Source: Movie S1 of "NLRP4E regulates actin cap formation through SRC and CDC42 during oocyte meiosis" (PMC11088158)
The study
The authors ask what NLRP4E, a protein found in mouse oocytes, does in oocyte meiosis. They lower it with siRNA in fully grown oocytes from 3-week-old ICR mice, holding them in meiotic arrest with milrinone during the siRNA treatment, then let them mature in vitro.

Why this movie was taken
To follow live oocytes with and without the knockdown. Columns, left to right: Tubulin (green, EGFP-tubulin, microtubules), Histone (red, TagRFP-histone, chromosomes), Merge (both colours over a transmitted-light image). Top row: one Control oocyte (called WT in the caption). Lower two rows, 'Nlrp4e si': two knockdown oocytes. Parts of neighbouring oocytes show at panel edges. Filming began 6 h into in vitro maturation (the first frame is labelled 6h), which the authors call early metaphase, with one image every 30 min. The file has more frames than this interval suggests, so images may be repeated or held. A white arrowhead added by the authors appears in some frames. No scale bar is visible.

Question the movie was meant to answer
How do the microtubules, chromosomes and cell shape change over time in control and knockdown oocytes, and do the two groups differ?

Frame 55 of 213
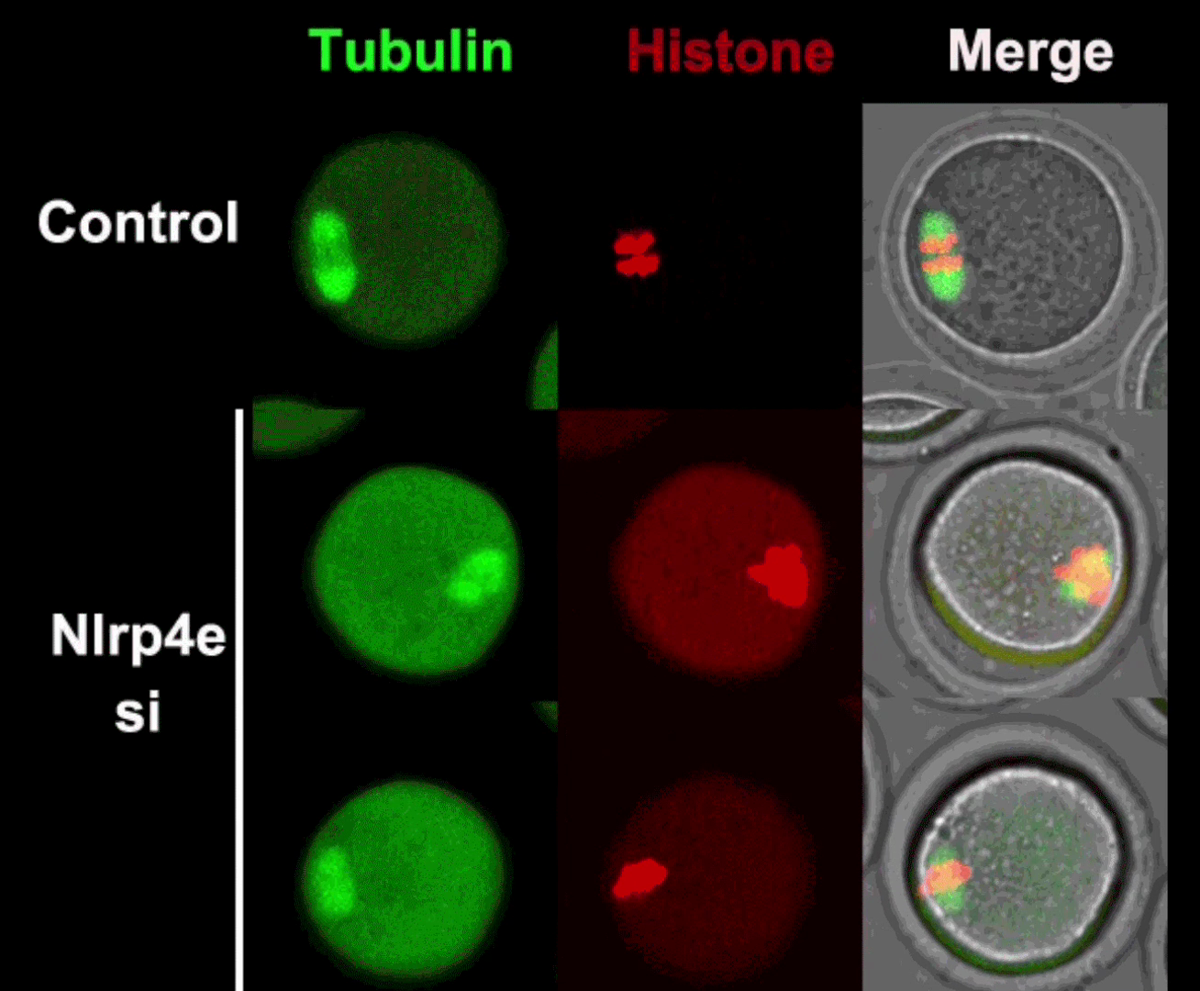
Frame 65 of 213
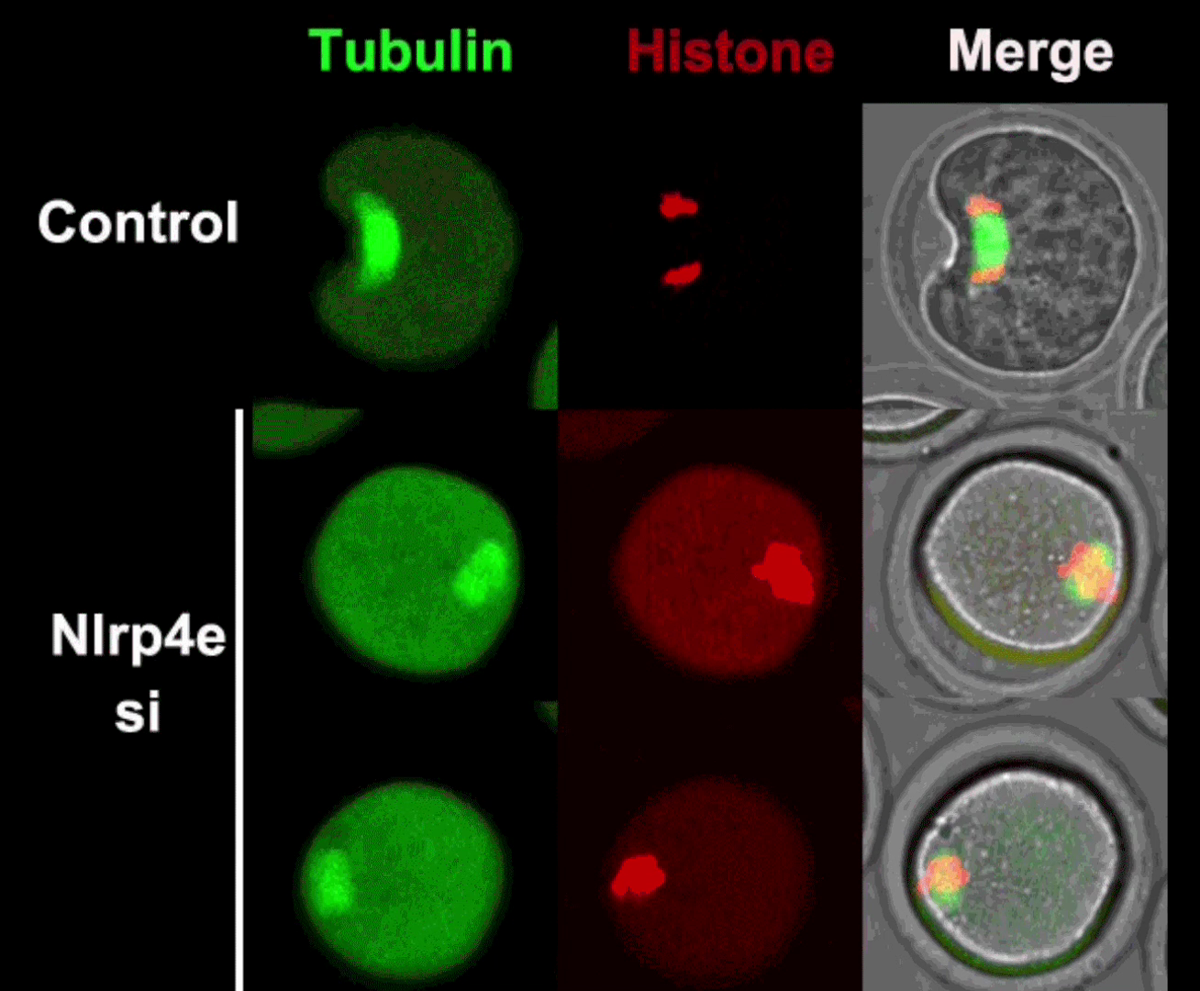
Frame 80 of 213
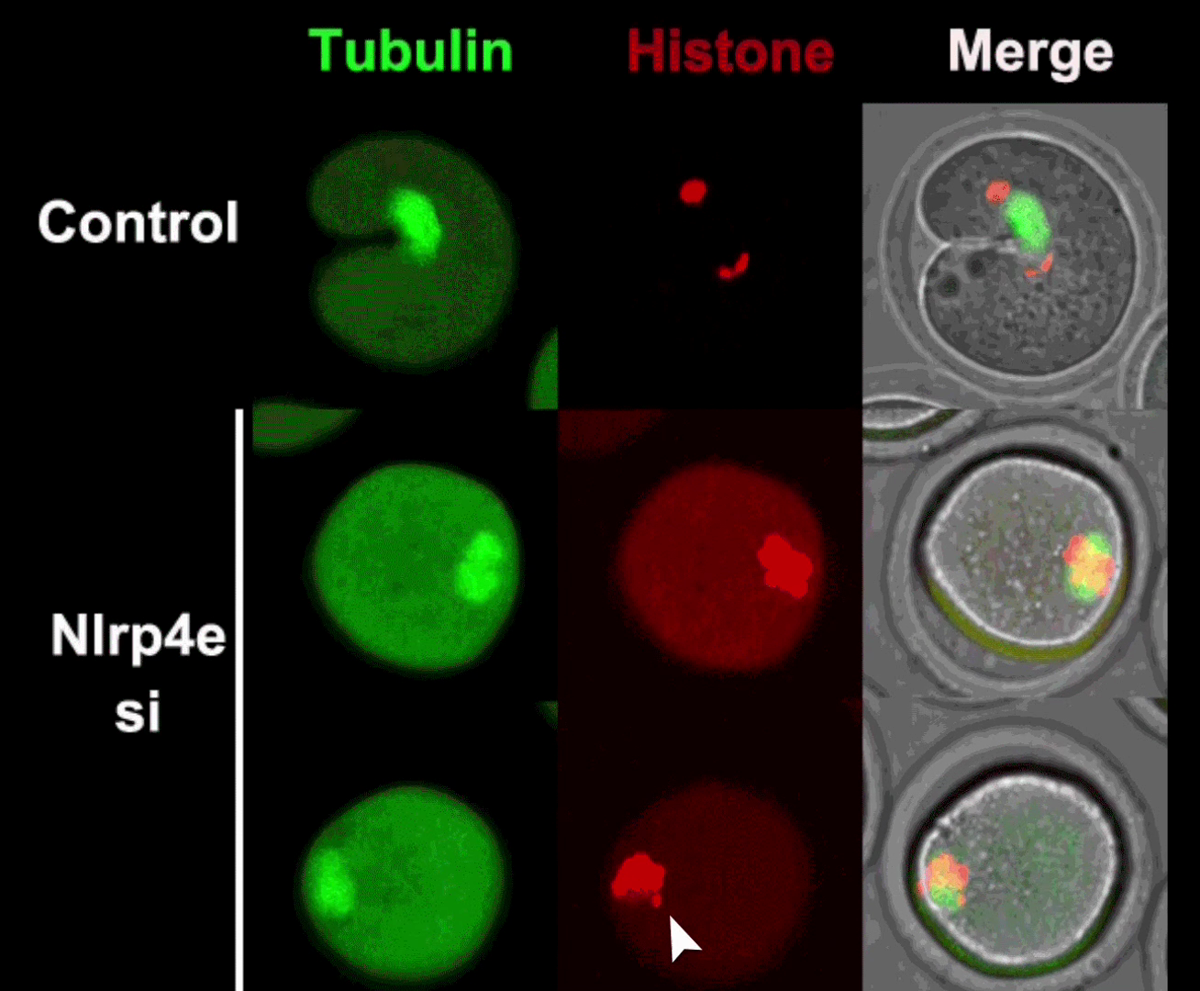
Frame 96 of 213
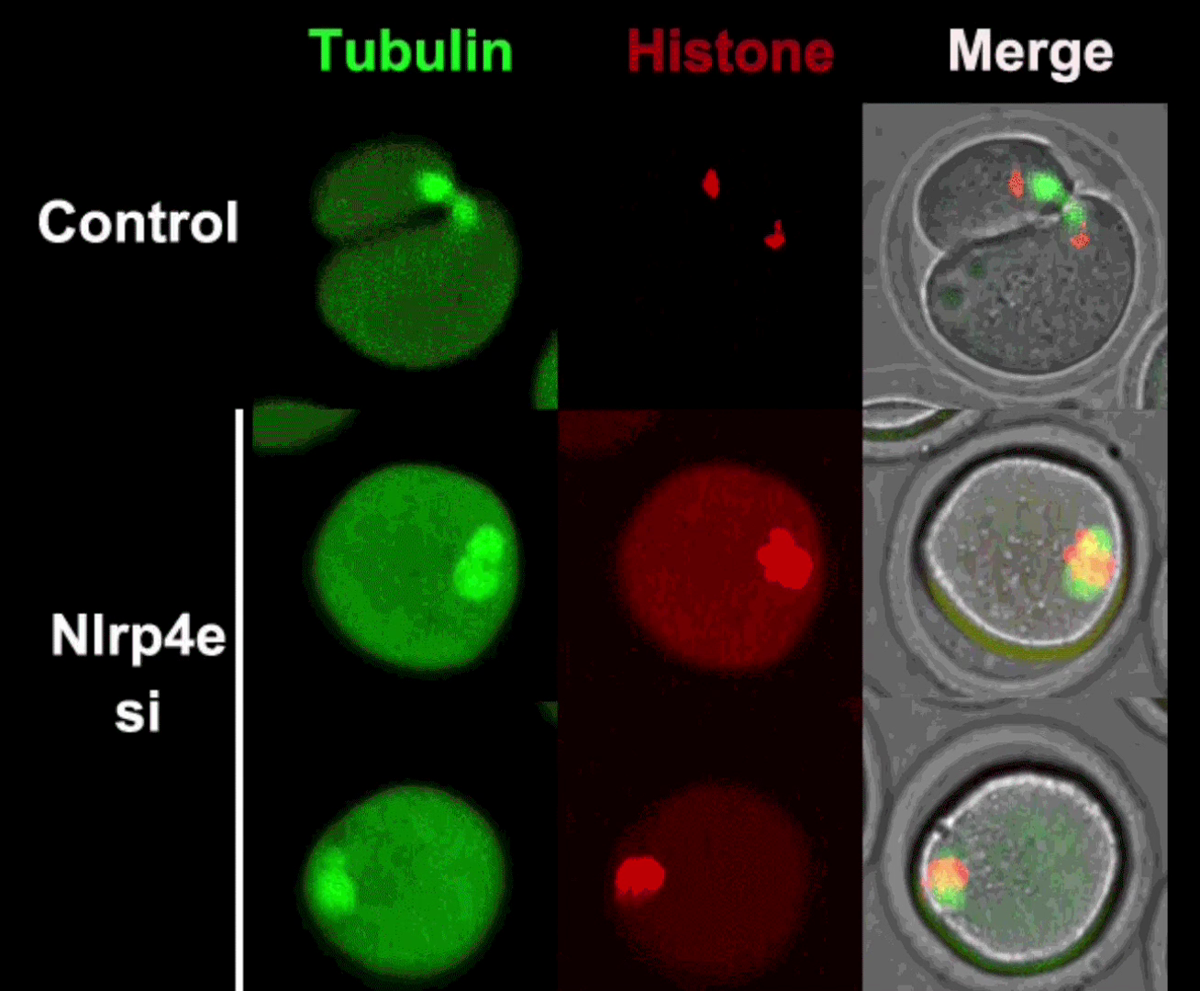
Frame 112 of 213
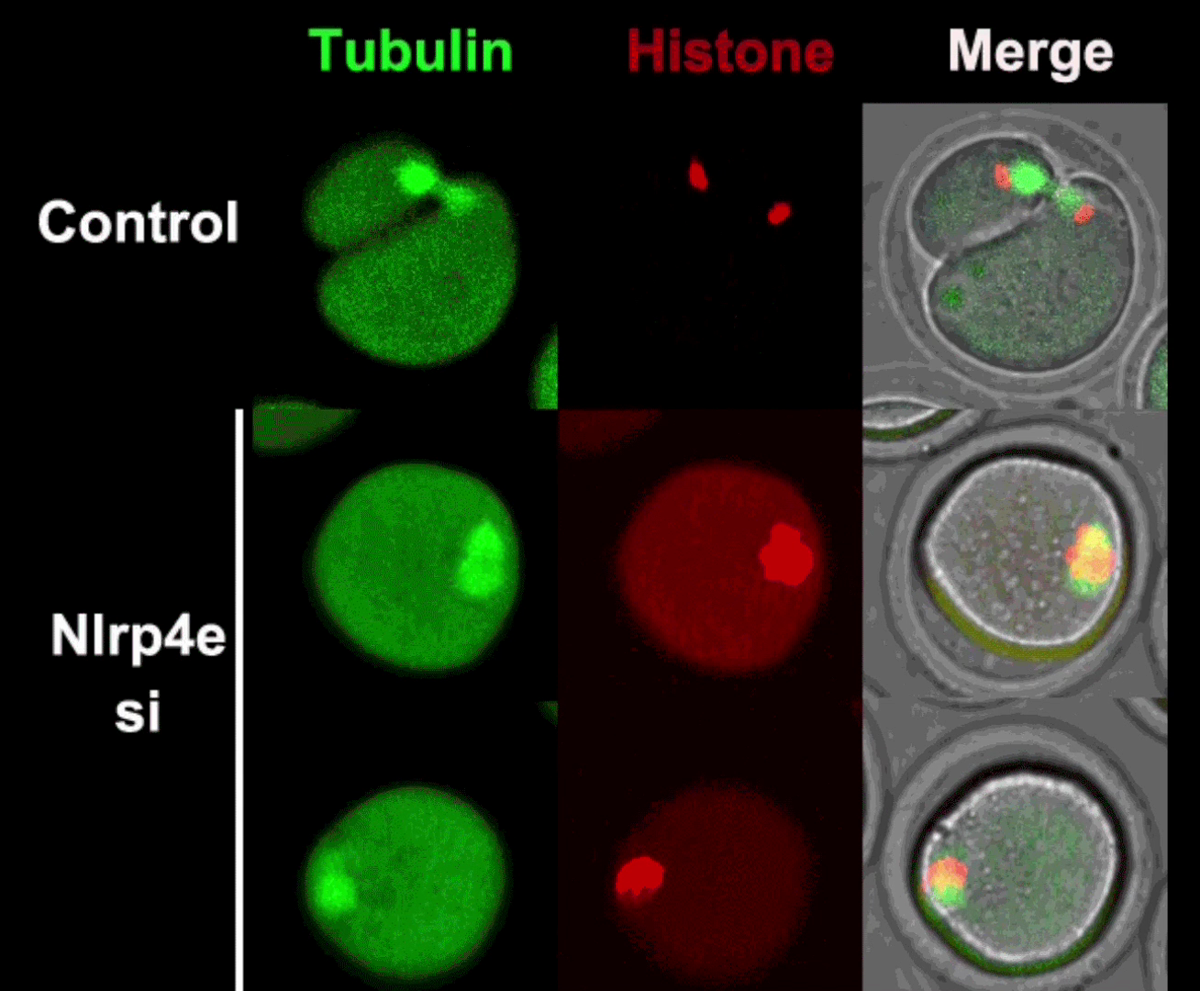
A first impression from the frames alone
A slow one-sided furrow sweeps across the oocyte and carries the anaphase spindle to the far cortex. Seen: the spindle lies parallel to the nearby cortex at anaphase (55, 61). The cortex folds inward only beside the midzone (65), and the cleft deepens over several time points (79, 80, 91). The spindle bends, moves inward, slims to a rod and is pinched against the opposite cortex (96), which notches too (109, 112). Known: the first polar body is normally cut off around a spindle perpendicular to the cortex. Inference: the advancing furrow pushes and pivots the spindle, so the final size split is set by the furrow path as well as by initial spindle position. It looks like the unilateral cleavage of some large embryonic cells, used here as a fallback when the spindle has not rotated.

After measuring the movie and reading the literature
One-sided furrow and spindle cross the egg together
In the single control mouse egg of this movie, the spindle lay flat beneath the cell surface when it divided, and one fold beside it cut inward across roughly two thirds of the cell while the spindle moved just ahead of it to the opposite side, leaving an oversized polar body; whether the fold pushed the spindle was not tested.

What cannot be tested comes first: this is one oocyte, one plane, one image per half hour, with no actin marker and no way to relax the furrow. The sequence is seen; its cause is not tested.

The first meiotic division of a mouse oocyte normally pinches off a tiny polar body from a spindle lying pole-first against the cortex. In the movie's only control (1 of 1), the spindle arrived obliquely and lay parallel to the left cortex by 7.5 h. Chromosomes separated at about 9.5 h. Half an hour later the adjacent cortex had folded in by 31 pixels, in a cell about 210 across. It deepened to 59 by 11 h while the opposite edge of the same section stayed within 3 pixels until 11.5 h. The cleft front crossed about 60-70% of the cell, and the spindle crossed about 100 pixels net of cell movement. It bowed with its middle leading and pivoted. At 12 h the far cortex measurably indented and the midzone was pinched there. The smaller cell ends at 28-29% of the section, against 53% predicted from the midzone at anaphase. Drift and held frames do not explain this.

A push by the furrow fits: no spindle movement precedes the first furrow image, the middle leads, and the cleft stays within 4.5-12 pixels of the spindle. Several measurements complicate it. Furrow and movement appear in the same image. The gap is not constant but halves. The cell itself shifted 13 pixels in the first step. From 12 to 13 h the spindle slid back along the far side. The midzone plane never predicted 29%, so later reshaping contributes to the final size. A spindle that moves itself, with the furrow following, remains possible.

The kind of event is known. In meiosis II a flat spindle induces a furrow in the nearest cortex (PMC3179692), and ingression pushes the spindle inward; in Cdc42-inhibited eggs it can reach the centre, without a polar body (PMC8448345). In meiosis I, unilateral furrowing with large polar bodies follows Nampt or Mos depletion (PMC7341875). What remains new is the crossing to the far cortex with cleavage completed there.

The 'fallback' idea is not supported. The paper's other filmed control (Fig. 2K) has a flat spindle and one-sided cleft at 10 h but ends with a small polar body. So the full crossing occurred in 1 of the 2 filmed controls shown.

The paper reports only that the polar body was extruded. Figs 4 and 7 show fixed actin staining and do not address this. The movie's control resembles oversized-polar-body oocytes arrowed in the knockdown panel, so it is a poor example of normal division.

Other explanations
1. A full ring that looks one-sided in this plane (about 12%). Against: in the same section the far edge stays at 2-3 px until 11.5 h while the near cleft is up to 59 px deep. Not excluded: an arc extending above or below the plane, or a faint far-side contraction without indentation.

2. The spindle moves by itself and the midzone keeps re-inducing the furrow behind it (about 25%). For: post-anaphase actin-driven migration exists in meiosis I (PMC6168559); timing is unresolved; the later sliding along the far cortex (12-13 h) is not a push from behind. Against: known migration is pole-first and outward; here it is sideways and inward with the middle leading, and no movement is seen before the furrow image.

3. Whole-cell rotation or drift. Field drift is 4 px or less; the cell centre shifts 13 px at 10 h, against about 100 px of net spindle crossing. Minor contribution only.

4. Why this oocyte was prone: prolonged milrinone arrest, injection, overexpressed tubulin, imaging stress. Raised cAMP gives two-cell-like divisions (PMC3256179), but from central spindles. Untested.

5. Repeated or spliced frames. Held images are confirmed; the 26 images form a continuous sequence.

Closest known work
NEAREST: PMC8448345 (Dehapiot 2021; opened): activated meiosis II eggs; RhoA-driven furrow ingression pushes the flat spindle inward against Cdc42-dependent attraction; in 8 of 27 Cdc42-inhibited eggs the spindle relocated toward the centre and no polar body came off; ROCK inhibition rescued relocation. Same proposed mechanism. Left as new: in meiosis I, without a targeted inhibitor, the spindle goes past the centre to the far cortex and cleavage completes there (1 oocyte).

PMC7341875 (Nampt 2020; opened): meiosis I, unilateral furrowing deep in the oocyte on the side nearer the midzone, with large polar bodies, after Nampt or Mos depletion; for Mos, over one third versus none in mock-depleted. Closest in stage and outcome; passages read do not describe the spindle being carried across.

PMC3179692 (Wang 2011; opened): flat anaphase II spindle first induces a unilateral furrow at the adjacent cortex, never the distant one (over 130 eggs), then rotation and bilateral furrowing. Same start, normal outcome.

PMC6168559 (opened): normal meiosis I is pole-first; notes disputed reports of parallel spindles that rotate.
PMC3256179 (opened): symmetric division with raised cAMP, from central spindles.
PMC3690527, PMC9993042 (opened): Cdc42 and Plk1 in cortical polarity; no such crossing in the passages read.

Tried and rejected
Automatic furrow-tip tracking failed at 11.5 h and most later times (jumped to the far cell edge); replaced by a restricted cleft mask at three thresholds, which found no cleft at 9-9.5 h; at 8.5 h the loosest threshold gave one false patch. This changed the earlier statement that the gap was constant: it narrows from 10-12 to about 5 px. Watershed split failed at 13-13.5 h; replaced by a notch-to-notch line. The lower-right far-side values of 83-85 px at 11-11.5 h are the near cleft, and were discarded. Drift and splicing rejected. No absolute speeds: no scale bar is visible. Searches for a one-sided furrow carrying an oocyte spindle to the opposite cortex found no match, in open-access titles and abstracts only; paywalled Mos work was not read.

